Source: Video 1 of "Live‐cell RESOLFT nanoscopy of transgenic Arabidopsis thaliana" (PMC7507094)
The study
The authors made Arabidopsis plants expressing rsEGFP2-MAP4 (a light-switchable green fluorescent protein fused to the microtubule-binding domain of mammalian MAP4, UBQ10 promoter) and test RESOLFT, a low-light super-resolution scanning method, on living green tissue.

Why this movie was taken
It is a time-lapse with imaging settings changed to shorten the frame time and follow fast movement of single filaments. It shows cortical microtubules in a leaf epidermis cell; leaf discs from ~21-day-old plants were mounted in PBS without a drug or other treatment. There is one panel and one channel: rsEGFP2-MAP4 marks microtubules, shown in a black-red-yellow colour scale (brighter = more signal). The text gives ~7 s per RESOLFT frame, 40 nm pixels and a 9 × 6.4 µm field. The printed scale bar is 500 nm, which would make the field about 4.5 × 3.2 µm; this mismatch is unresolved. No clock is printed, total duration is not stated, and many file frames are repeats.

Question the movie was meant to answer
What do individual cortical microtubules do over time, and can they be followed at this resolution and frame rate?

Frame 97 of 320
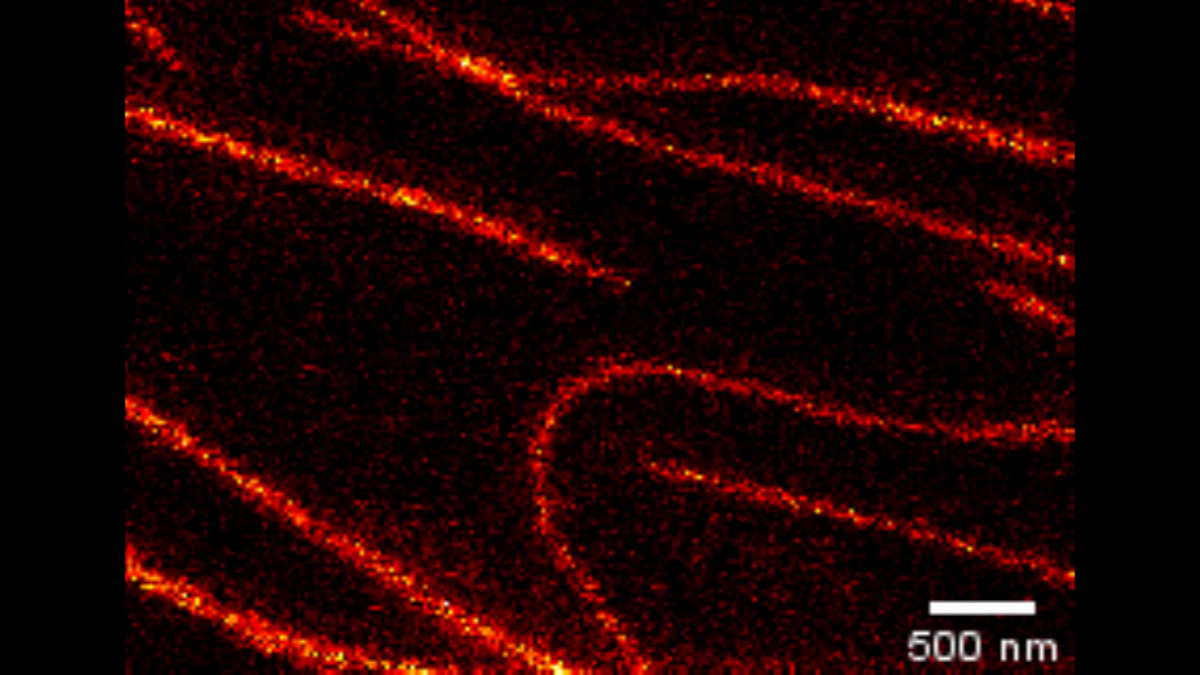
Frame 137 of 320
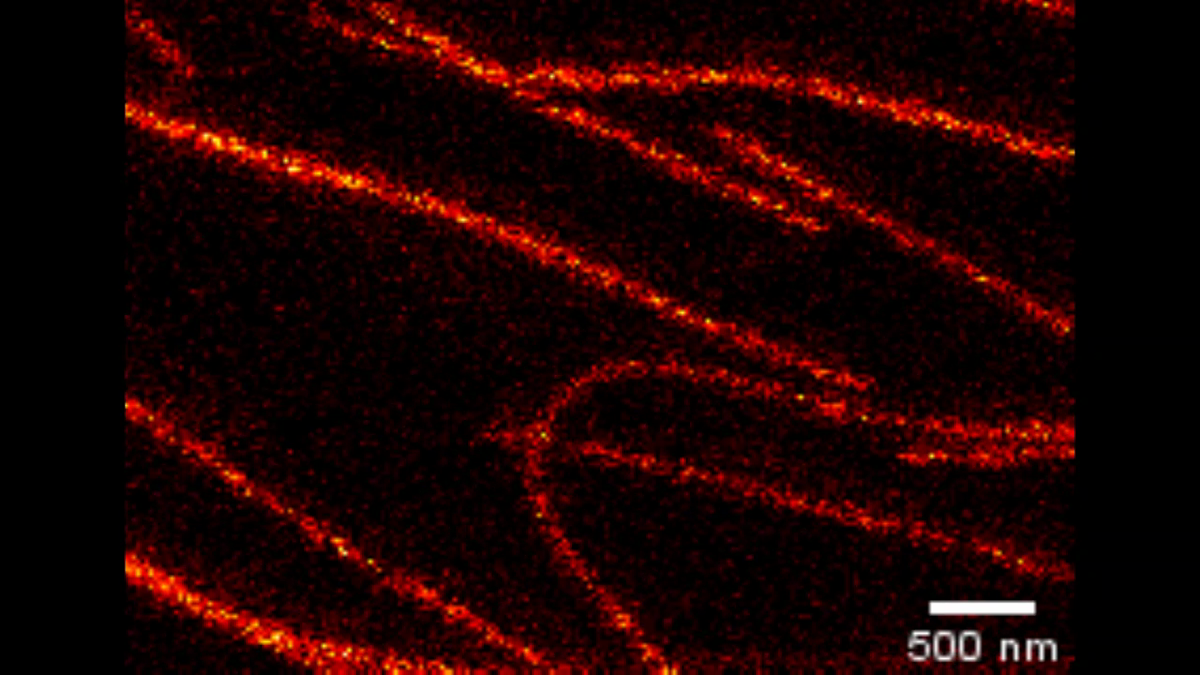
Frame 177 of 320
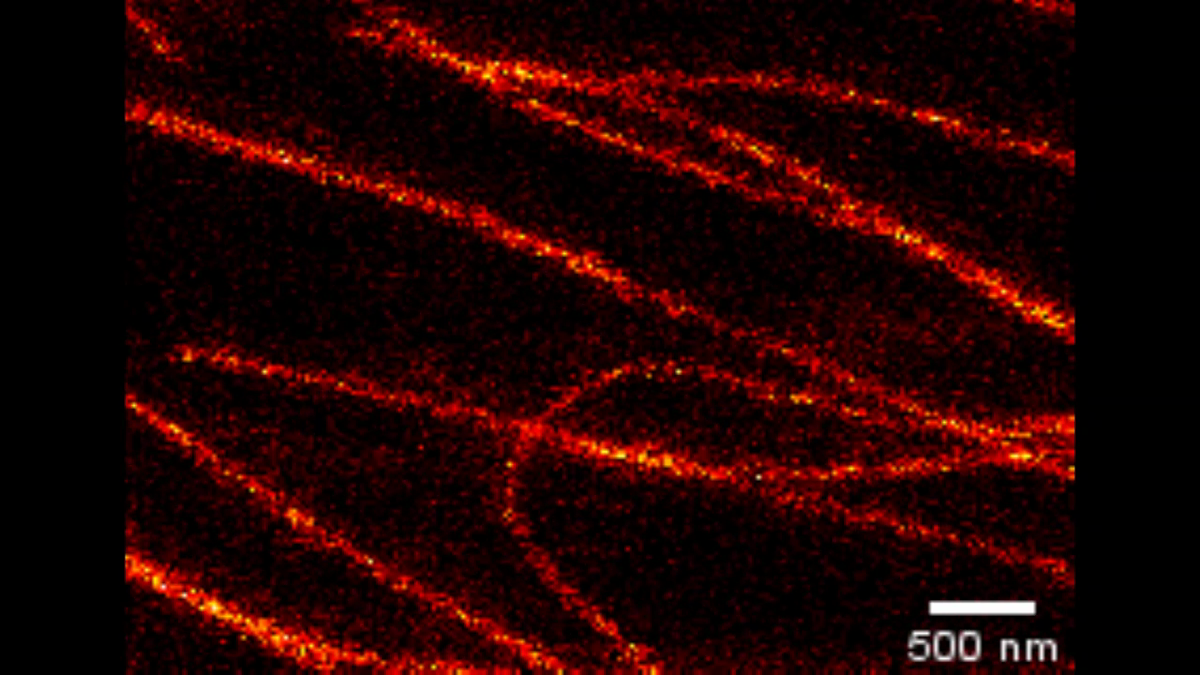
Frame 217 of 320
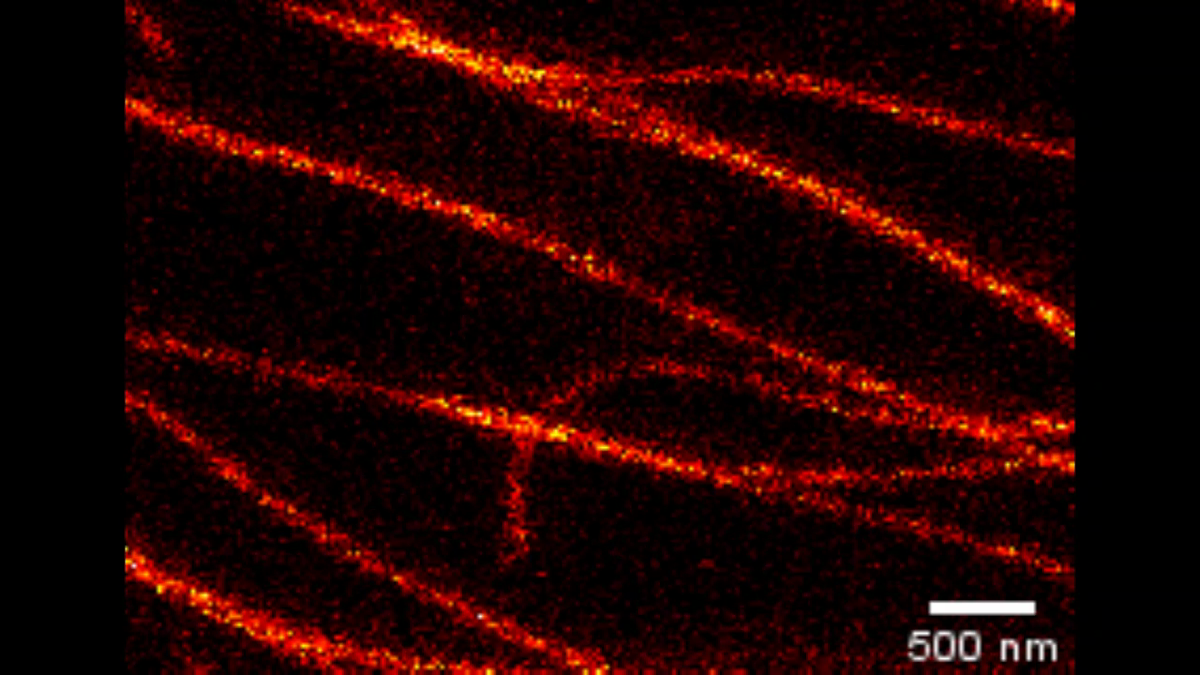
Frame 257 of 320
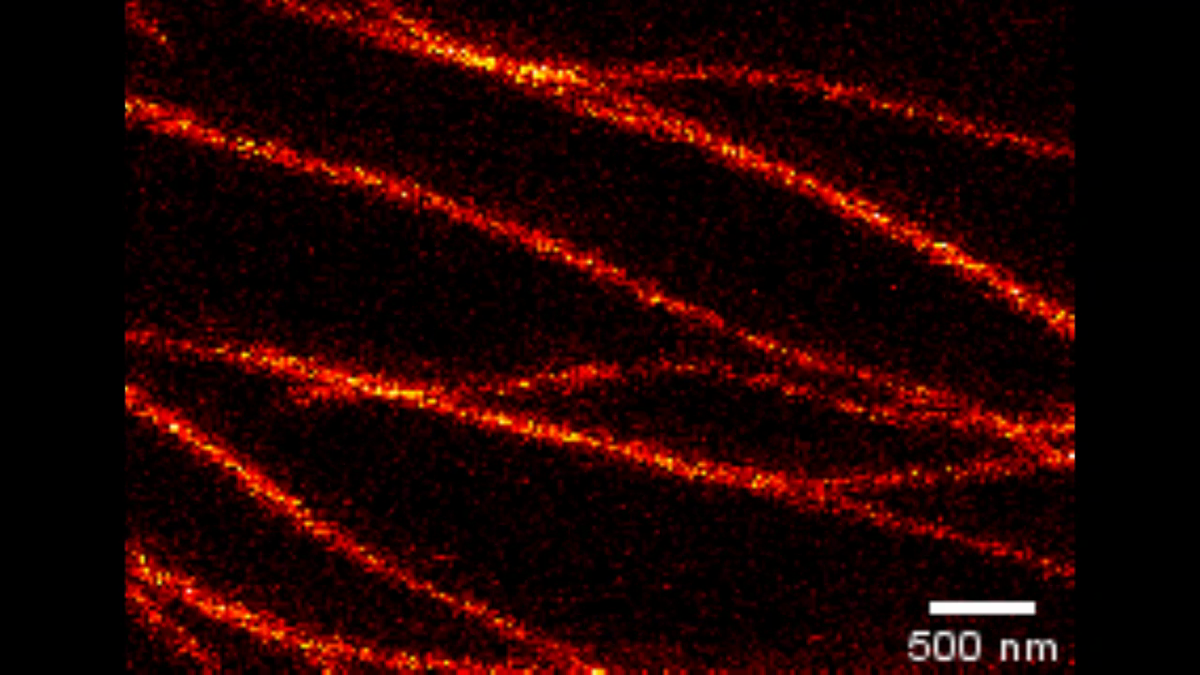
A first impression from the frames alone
A microtubule holds a very tight hook for over two minutes, then opens when its far leg is lost. The straight growing segment turns through nearly a right angle in one scan (63 to 72). Its curve has a radius of about 0.5 µm by the bar (1 µm by field size), persists to frame 216, and opens after the leg vanishes (217 to 257). If persistence length is of millimetre order, as for ordinary microtubules, keeping this curve costs very roughly hundreds to a thousand or more kT, so thermal bending is excluded and the contacts must carry piconewtons to tens of piconewtons. The opening shows the curve was mostly elastic, not a permanently curved lattice. It may reveal how strong cortical tethers are, or that MAP4-coated or damaged lattices are softer.

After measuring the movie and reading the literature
Plant microtubule bent into a long-lasting tight hook
One growing microtubule in a leaf cell swung sideways into a hook of about 1 micrometre radius and stayed hooked for about two minutes; its tightest part and far leg then disappeared, and the gently curved piece that remained straightened only about 14–27 seconds after that loss began.

First, what is missing: no force, contact or stiffness was measured, no inhibitor, mutant or second marker exists here, and there is one hook and one opening.

The hook is real. The file holds 40 scans, each shown eight times. Its native grid is 225 x 160; with tabulated 40 nm pixels and dwell times, the field is 9.0 x 6.4 µm and a scan takes 6.84 s. The printed bar is about twofold wrong, so the radius is about 1 µm, not 0.5 µm.

A straight growing microtubule turned by 97° between frames 57 and 65, loosened to 1.4–1.6 µm radius and slid for three scans, then settled into a 147–190° hook with a radius of 0.93–1.29 µm until frame 209. The bent state lasted about 130 s. If persistence length is 1 mm, the traced stretch stores about 1,100–1,330 kT and needs about 4 pN. Under that assumption thermal bending is excluded, but tens of piconewtons are not needed.

The opening needs a narrower account. The leg was a stub at frame 217 and gone at 225, and the tightest part of the curve went with it. Only an upper shoulder, turning 19–38°, could be followed. It kept its slope at 217, 225 and 233 (-23°, -24°, -19°), fell to -6° at 241 and stayed between -1° and -6° to 281, then returned partly to -10° at 305. So the movie does not show the hook itself recoiling, nor prompt opening on leg loss. A free piece should recoil in under a second (inference); contact with the crossing bundle may have held it. Shrinkage and regrowth, or partial softening by MAP4 or light, are less likely but not excluded.

The cause of the bend is inferred. A neighbouring tip swung the same way between frames 9 and 17. Haze rose near the hook at 57–73 and 97, but not at the neighbour's swing, and elsewhere without bending, so an organelle is not demonstrated.

Repeats: neither of 2 other movies shows a hook in sampled frames, though Video S3 has a strong bow. Figure 3 shows a comparable hook, by eye, in 4 of 4 panels of a 15-minute series. The text read does not analyse bending. PMC11811878, the nearest paper opened, notes that plant microtubules look less straight than millimetre stiffness predicts and cites streaming and cellulose synthase forces.

Verdict: observation confirmed with corrected scale; interpretation partly supported; one well-resolved case of a known kind. Fitting the Figure 3 series, then a non-MAP marker and actin inhibition, are the next tests.

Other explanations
1. Softened or partly set lattice, from MAP4 or light (about 15%, not exclusive). For: slope persists after leg loss and partly returns at 289–305; MAP4 reporter only. Against: the shoulder lost most slope in one scan. The tight part is untested.
2. Opening is shrinkage past the shoulder and regrowth along the bundle (about 15%). For: the tip is hidden in the bundle and regrowth is seen. Against: the shoulder is still present at 233, and losing and rebuilding over 1 µm in one 6.84 s scan is unlikely given growth of about 0.7 µm per scan and shrinkage of about 1.3 µm per scan (my estimates).
3. Two filaments meeting at the apex (under 5%). Against: the straight segment is seen to turn, and one continuous trace is followed at 97–121 before other filaments cross the apex. The off-field ends are not visible.
4. Scan distortion, drift or splicing (under 2%). Against: neighbours stay in place and the hook repeats over 19 scans. The drift estimate rises to about 10 display pixels (about 0.1 µm) late in the movie, too small and slow to make a hook.

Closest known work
Nearest opened: PMC11811878 (matched passages). It states that isolated microtubules have millimetre-range persistence length but look less straight in plant cells, perhaps through cellulose synthase forces and streaming, and that the effective persistence length in plant cells had not been quantified. Same: bent cortical microtubules and candidate forces. Differs: simulation, no single hook followed. Left as new: one hook timed and fitted at 40 nm pixels, and the delayed straightening of its remnant.
Not opened in full (title/abstract opening only): PMC4790857, animal microtubules bent through transport towards pinning points; same idea of pinned bends, different cells. PMC5997327, CLASP tethers microtubules to the Arabidopsis cortex.
PMC8750215 (opened by word search, nothing on bending returned).

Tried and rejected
Bar-based scale (rejected by pixel grid and Table S1). Spline bending energy after leg loss (unstable; replaced by tangent slope, which sees only the shoulder). Haze in fixed boxes as a marker of an organelle (rises with the hook's two movements, but not with the neighbour's swing, and also without bending). A direct plant report of pinned tight hooks: 8 title/abstract searches, none found among the papers returned. My earlier statement that such hooks are ordinary in this material was too wide: 1 of 3 movies plus one figure series.

